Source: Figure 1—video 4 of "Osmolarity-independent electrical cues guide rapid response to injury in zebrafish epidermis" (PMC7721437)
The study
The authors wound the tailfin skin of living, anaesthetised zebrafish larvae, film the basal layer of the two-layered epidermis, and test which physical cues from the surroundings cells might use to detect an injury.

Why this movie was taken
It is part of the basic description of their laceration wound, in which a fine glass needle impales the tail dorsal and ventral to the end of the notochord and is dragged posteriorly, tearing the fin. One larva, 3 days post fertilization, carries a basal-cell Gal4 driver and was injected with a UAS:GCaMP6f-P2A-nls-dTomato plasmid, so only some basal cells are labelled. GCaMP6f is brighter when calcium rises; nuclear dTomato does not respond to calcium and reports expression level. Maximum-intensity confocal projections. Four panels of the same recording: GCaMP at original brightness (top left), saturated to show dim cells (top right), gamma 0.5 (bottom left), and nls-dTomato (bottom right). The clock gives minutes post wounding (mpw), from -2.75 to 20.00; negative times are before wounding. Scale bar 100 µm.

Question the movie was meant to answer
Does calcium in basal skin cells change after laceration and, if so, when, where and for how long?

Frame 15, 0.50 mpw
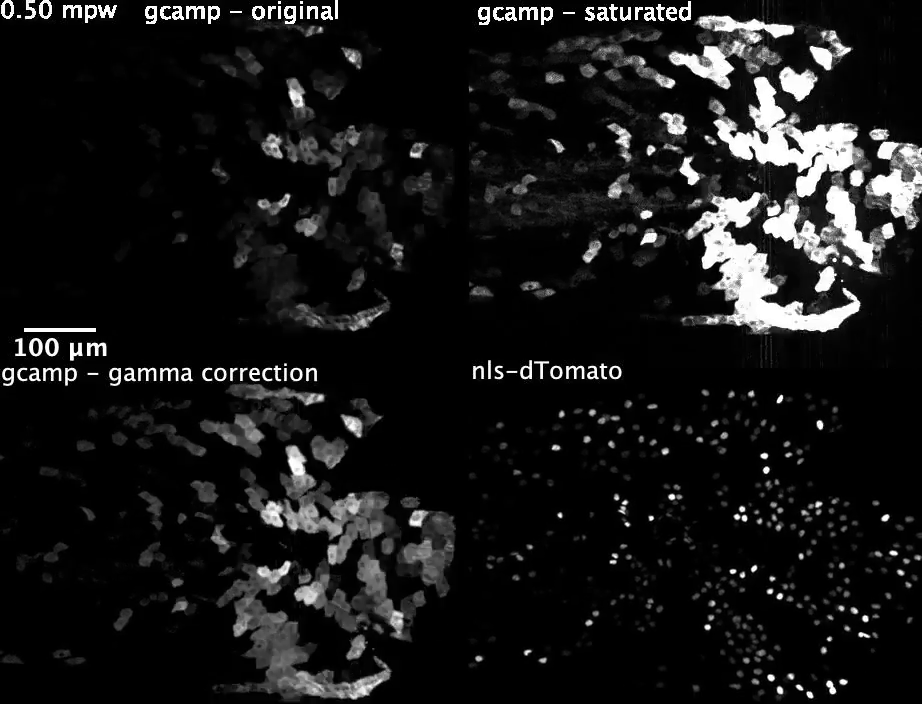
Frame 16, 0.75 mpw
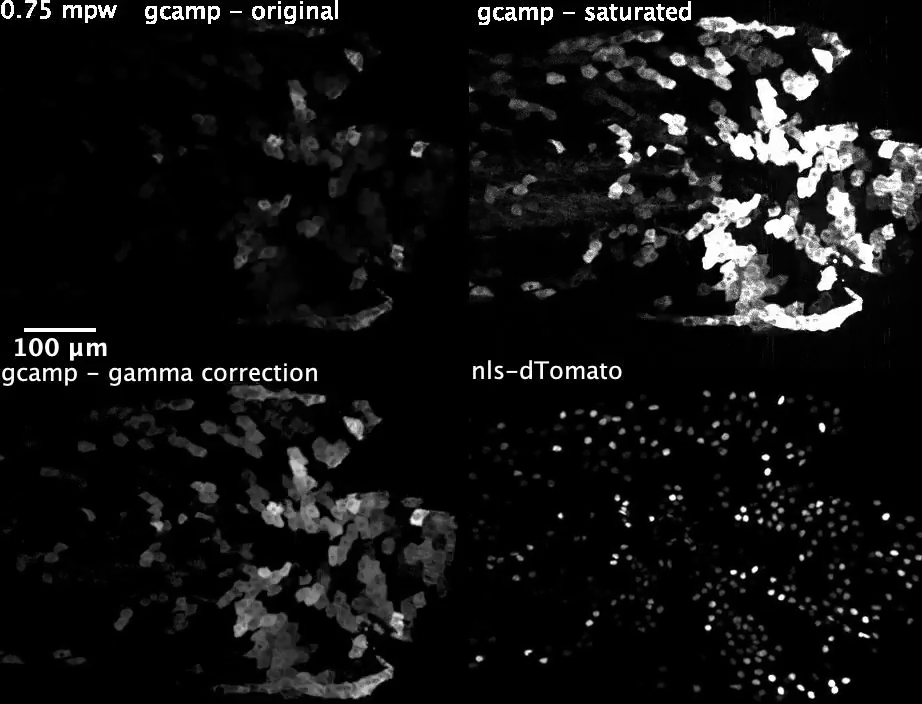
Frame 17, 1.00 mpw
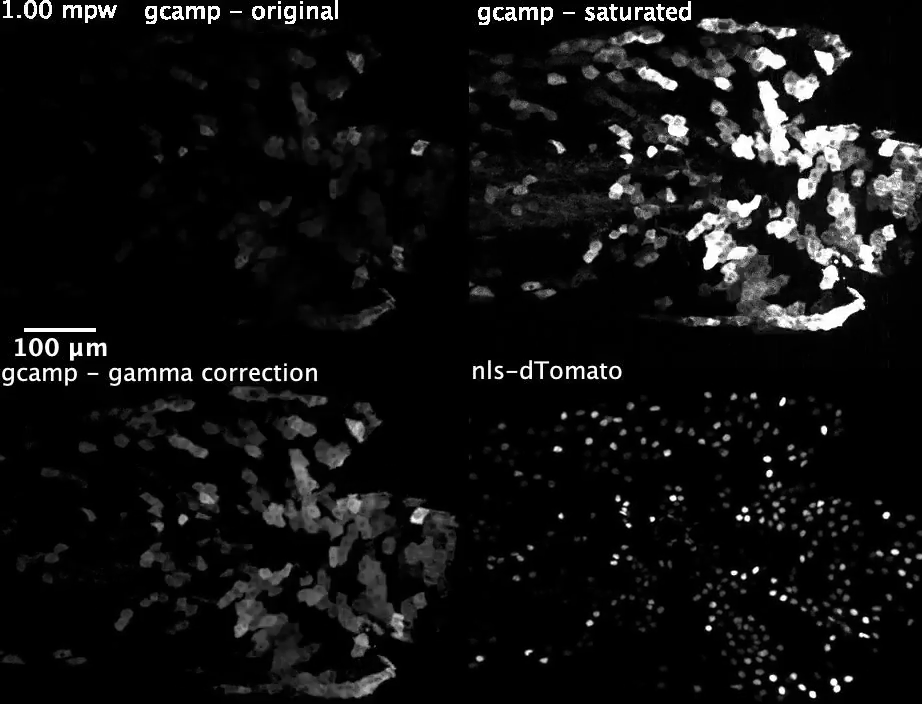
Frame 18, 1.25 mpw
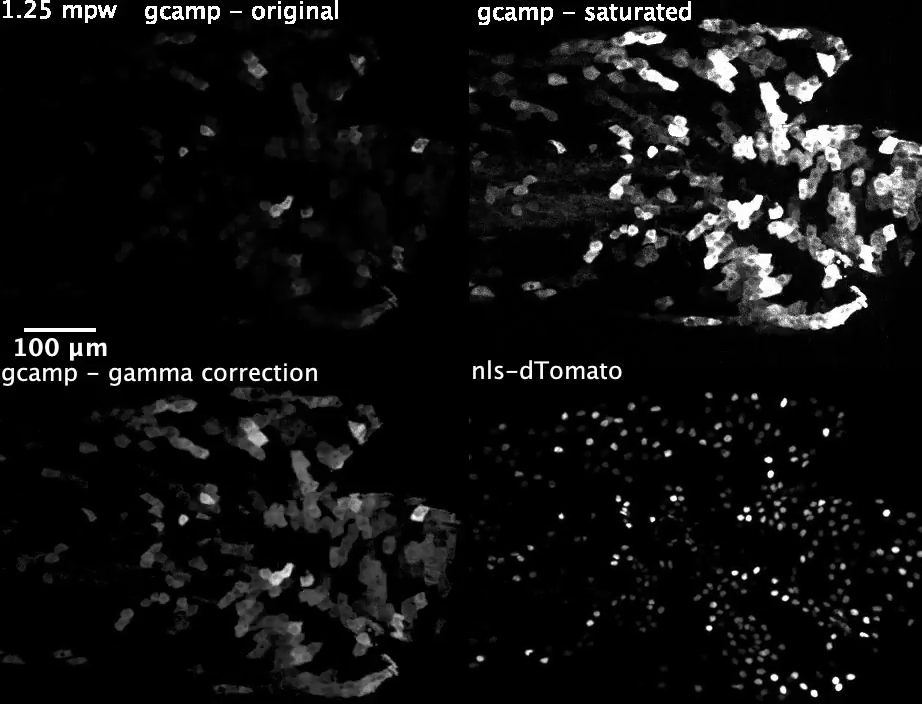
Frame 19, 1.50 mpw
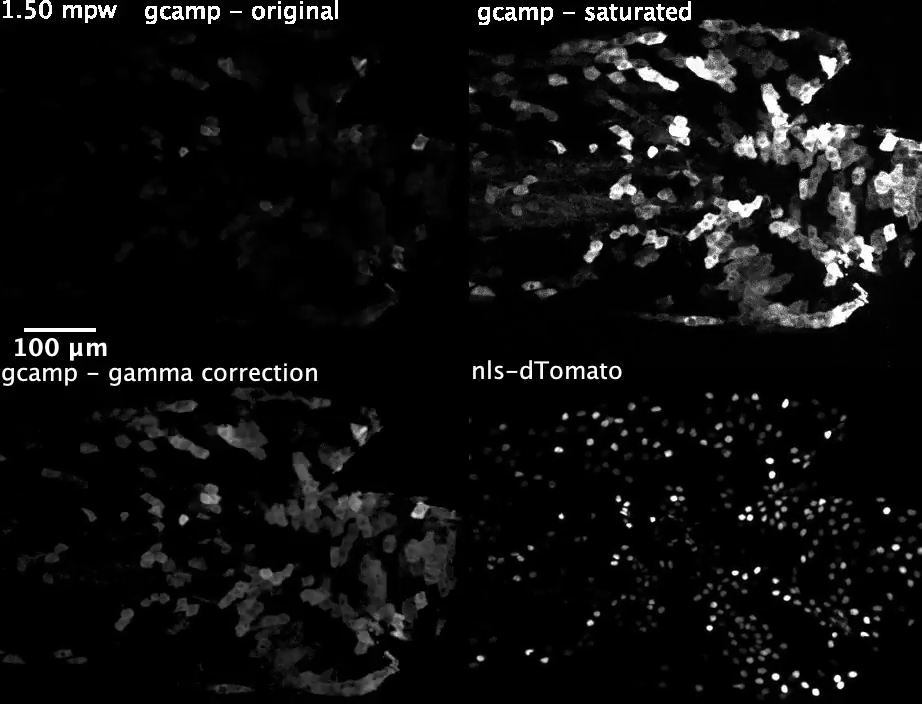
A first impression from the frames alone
A spot beside the probable neuromast fires twice: ahead of the front, then again after the ring. Seen: an elongated, bent cell or pair flashes sharply at 0.50 mpw while its neighbours are still dim. At 2.25 mpw a bright profile of similar shape appears at what looks like the same position, just after the ring lights at 2.00 mpw. The notes treat these as separate events. Inference: if it is the same cell, this site is unusually sensitive or can pulse repeatedly, with about 1.75 min between pulses. That would point to a specialised cell beside a sensory organ, and not only to distance from the tear. The match is by position and shape in the contact sheets, so identity is not proven.

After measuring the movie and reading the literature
Same skin cells flash twice beside a gap
In one wounded fish larva, a group of at least three skin cells beside a round gap that may be a sensory organ flashes with calcium at 0.5 minutes and again at about 2 minutes; other skin cells also flash twice, and whether the gap matters is untested.

What is missing comes first. One larva, one site, no neuromast marker, no other calcium movie, and few cells at equal distance from the tear. Specialisation cannot be decided here.

The observation itself is sound. After alignment on red nuclei, the spot is a group of at least three nuclei on the posterior side of the gap. Three of three pulse twice. The signal rises from about 1 or less to about 48 units at 0.50 min and falls at once. The upper part rises again to 33 and 45 at 2.00-2.25 min, the lower part to 37 at 2.25. Afterwards it stays quiet. Red signal shows no pulse and the flashes are not saturated. The reader's uncertain shape match is therefore a match by nuclei, although a projection cannot fully exclude an overlapping cell.

The second flash belongs to a short sequence: a site above the gap at 1.75 min, ring and upper cell at 2.00, lower cells and a dim posterior neighbour at 2.25, another nucleus at 2.50. It may be a local secondary wave. Cause and direction are untested at 15 s per frame. The first flash was early but not alone: five nuclei farther forward first peaked in that frame.

Double firing is not peculiar to this site. Across the fin 42 of 277 nuclei did so, against 4 in the red control, with whole groups dorsally and ventrally. But those groups lie nearer the tears. At similar fore-aft position, 6 of 7 responding nuclei near the gap re-fired against 8 of 35 elsewhere. At matched distance from hand-placed tear points it was 6 of 8 against 1 of 6 (p=0.10), and none of 4 comparison patches equalled it. This leans toward the reader's idea. Yet the nuclei fired in about two joint events, the site was chosen after the fact, three of the six had weak first peaks, and two bright labelled neighbours fired once. I give specialisation 0.2.

The gap looks like the dark neuromast holes in video 3, but its identity is inferred.

The paper describes one fast wave, averaged over distance and fish. Repeated transients after wounding are known in fly epidermis, in about 40% of flash-zone cells, in zebrafish fin wounds, and in cultured corneal cells, where peak number first rises with distance. New is only this example beside a probable neuromast. The authors' seven GCaMP larvae, with true distances and a neuromast marker, could settle whether the place matters.

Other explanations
1. Specialised or more excitable cells beside the neuromast (about 0.2). For: 6/7 against 8/35 at x 185-260 (Fisher p=0.003); 6/8 against 5/17 at x 180-240 (p=0.08); 6/8 against 1/6 at matched tear distance (p=0.10). Against: the six nuclei take part in about two coordinated events in one animal, so p values are too small; the site was picked after seeing it; only 6 of 11 nuclei within 45 µm re-fire when silent ones are counted; two labelled neighbours, (184,167) and (205,147), have one slow peak only; of the six, (202,164), (205,189) and (216,157) have weak first peaks (14, 7, 16 units), leaving 3 of 8 at the strictest criterion against 0 of 3.
2. Ionocyte progenitors, which arise in pairs beside neuromasts (PMC11528218). A subcase of rival 1. Against: at least three nuclei, no marker. About 0.03.
3. Different overlapping cells firing at the two times. Against: same outline in overlay, both pulses centred on the same tracked nuclei. An unlabelled-nucleus or other-plane cell cannot be fully excluded in a projection. About 0.03.
4. Motion, focus or brightness artefact. Against: no dTomato pulse, local difference maps. Below 0.02.
5. Spontaneous firing unrelated to the wound. Against: these ROIs are flat before wounding (sd 0.03-0.04) and after frame 30; but the pre-wound record is only 12 frames. About 0.02.

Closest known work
Nearest opened: PMC3629559 (passages), Drosophila embryo epidermis: about 40% of cells in the wound flash zone oscillate, about 30% only once, none more than three times. Same: repeated transients minutes after wounding. Differs: fly, no sensory organ.
- PMC8032883 (passages), 3 dpf zebrafish fin fold, mosaic GCaMP6s: 'calcium oscillations' at the wound, blocked by thapsigargin. Same tissue and age; nothing on neuromast-adjacent cells in the passages read.
- PMC6409003 (passages), corneal endothelium in culture: many cells oscillate during the wound wave, and the number of peaks rises with distance to about rows 7-10. This offers an ordinary reason for re-firing at a distance.
- PMC11856899 (opened, abstract-level passages): calcium oscillations near butterfly wing wounds.
- PMC11528218 (passages): ionocyte pairs beside neuromasts; no wound calcium seen in the passages.
- Abstract only: PMC3963930, keratinocyte calcium waves with ring pattern; PMC8455828, ear support-cell calcium transients.
Left as new: one example of cells bordering a probable neuromast firing twice, the second time together with the rim. Searches found no direct match.

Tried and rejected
- Saturation, duplicate frames, drift, expression change: checked, do not explain it.
- Single-cell identity: rejected.
- Uniqueness of double firing to this site: rejected.
- My earlier statement that the reader's distance-matched refutation was largely met: withdrawn. The matched test is small and leans the other way.
- The AP-matched p=0.003 is not taken as evidence of specificity: nuclei are not independent and the match is not true wound distance.
- First tracker run failed, replaced. Global late-peak (52 late peaks at two-fold) and pre-wound counts (38 nuclei with an interior peak) were not used: not checked against dTomato, and registration shifts at the wound. They do mean that tissue-wide quiet before and after is not claimed.
- The ring fires strongly once only; not counted as a clear re-firer.

